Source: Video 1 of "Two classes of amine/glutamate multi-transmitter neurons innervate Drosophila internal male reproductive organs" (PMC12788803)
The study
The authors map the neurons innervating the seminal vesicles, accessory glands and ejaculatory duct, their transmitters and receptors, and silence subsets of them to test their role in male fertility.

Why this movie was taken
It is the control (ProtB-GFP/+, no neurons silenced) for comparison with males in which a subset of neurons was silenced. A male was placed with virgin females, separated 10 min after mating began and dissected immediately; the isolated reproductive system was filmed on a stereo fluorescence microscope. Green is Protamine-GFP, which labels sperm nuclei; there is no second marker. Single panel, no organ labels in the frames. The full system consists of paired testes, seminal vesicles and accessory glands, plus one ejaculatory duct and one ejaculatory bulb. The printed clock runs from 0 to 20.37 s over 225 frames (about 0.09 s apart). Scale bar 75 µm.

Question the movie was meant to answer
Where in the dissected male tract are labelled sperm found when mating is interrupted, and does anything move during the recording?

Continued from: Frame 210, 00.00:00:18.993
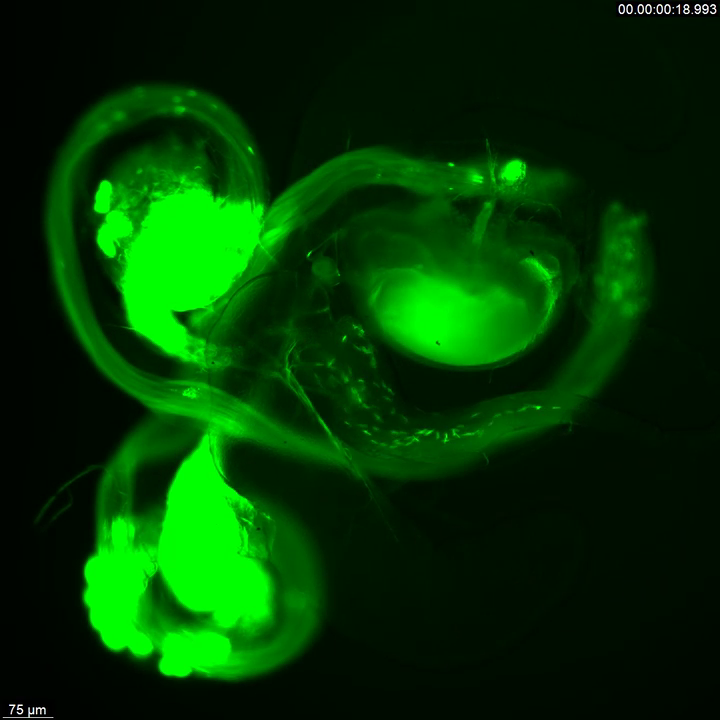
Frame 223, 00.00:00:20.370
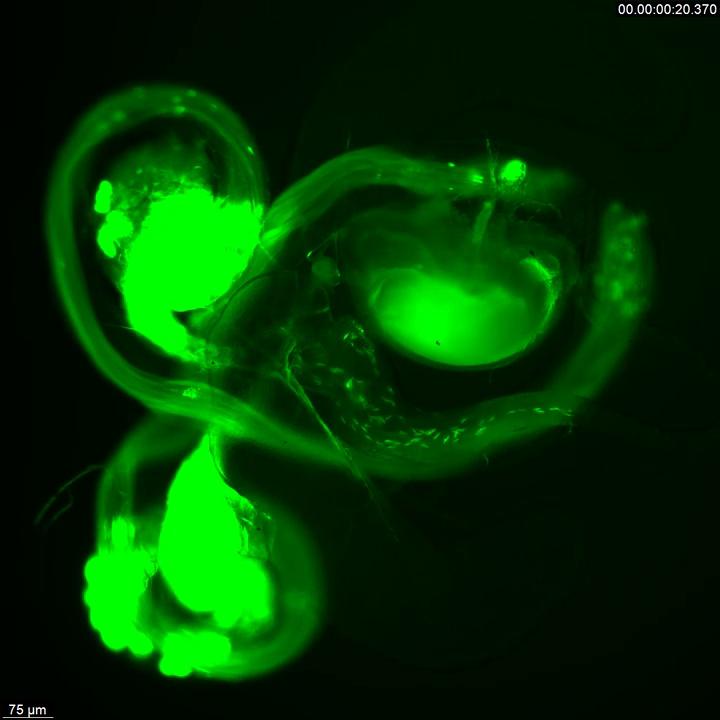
Sperm stay motile to the end of the recording, and the leading ones in the probable ejaculatory duct move out once more. The front row of Protamine-GFP nuclei holds nearly still at first, then gains about 20 µm in the last half second or so, nearly in single file along the path. This takes them only some 15 µm beyond where they began, and about 45 µm short of their farthest reach near 11.6 s. Swimming or towing by tails fits this, as does a small fluid push. Earlier advances slipped back, so it need not be lasting transport.

Nearer the vesicles, sperm remain spread toward the strand and across the middle and keep reorienting without re-forming two rows. This weakens the idea of a brief wall movement and suggests sperm mixing within a wide lumen. The bend patch loosens further, its needles at varied angles.

Both vesicles remain full, and no sperm stream leaves them. With neurons unsilenced, this control therefore has sperm in the duct as well as in storage, with persistent local movement but no visible ejaculation in these 20 s.

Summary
Sperm mature in the testes, wait in the seminal vesicles, and are moved by muscle into the ejaculatory duct, where they mix with gland secretions. In this male, separated 10 min into mating, both vesicles stayed packed with Protamine-GFP, while sparse nuclei occupied the probable ejaculatory duct. From 0.8 s to the end, these nuclei kept changing angle and spacing. Beyond the bend, single nuclei ran at roughly 10-45 µm/s and passed one another in opposite directions (about 4.4-6 s and 15-17 s), so they were probably swimming. The leading nuclei advanced from about 7.4 to 9.9 s, were farthest at 11.6 s, some 60 µm beyond their start, slipped back by 14.0 s, and ended about 15 µm beyond their start. A brief contraction-like movement began between the vesicles at about 10 s, reached the upper duct at 10.737 s and relaxed by about 11.5 s. Neither vesicle visibly emptied, so the duct sperm moved back and forth with little net transport.

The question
The movie answers this partly. Labelled sperm lie in both seminal vesicles, probably as bundles near the testis bases, and as separate nuclei in the probable ejaculatory duct (0.000 s and every later frame). The probable bulb shows a smooth glow but no resolvable nuclei, so sperm there are neither shown nor excluded. Movement is clear: nuclei rearrange between 0.000, 3.857, 14.040 and 20.370 s, and tissue shifts at 10.188-10.737 s. Two-way traffic favours swimming as the main cause, as does other work in which control sperm swim in this duct (PMC10786823). The duct wall's share is unresolved, because tails and walls are unlabelled and the image refreshes only every 0.28 s. Organ names are inferred. This control alone cannot show what silencing does. In the companion movie of one silenced male, separate nuclei lie only in the vesicles' narrow outlets and near the duct entrance.

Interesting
1. Sperm in the outer duct pass one another in opposite directions within about 10-15 µm. Each head could be swimming or towed by its own tail, or opposed fluid layers could carry them. I am sure of the crossing paths and fairly confident of swimming. Label tails and add inert beads: beads that do not follow the sperm would exclude flow.

2. Tissue between the vesicles, then the upper duct, twitches once after removal from the body. The order fits the spontaneous peristaltic waves that the same study records by calcium imaging, starting at the vesicle-duct junction. Alternatively, cut motor axons might still release transmitter. I am moderately sure it is contraction, less sure that it is one travelling wave. Image muscle calcium and sperm together for several minutes, with and without blocking synaptic release.

3. Nuclei spread across a broad upper duct but form a near single file farther out, most clearly at 10.463 s. A narrowing or closed sphincter might restrict passage, or the focal plane may sample only part of the lumen. I am sure of the pattern, unsure of the anatomy. Label the duct muscle and epithelium and take confocal stacks.

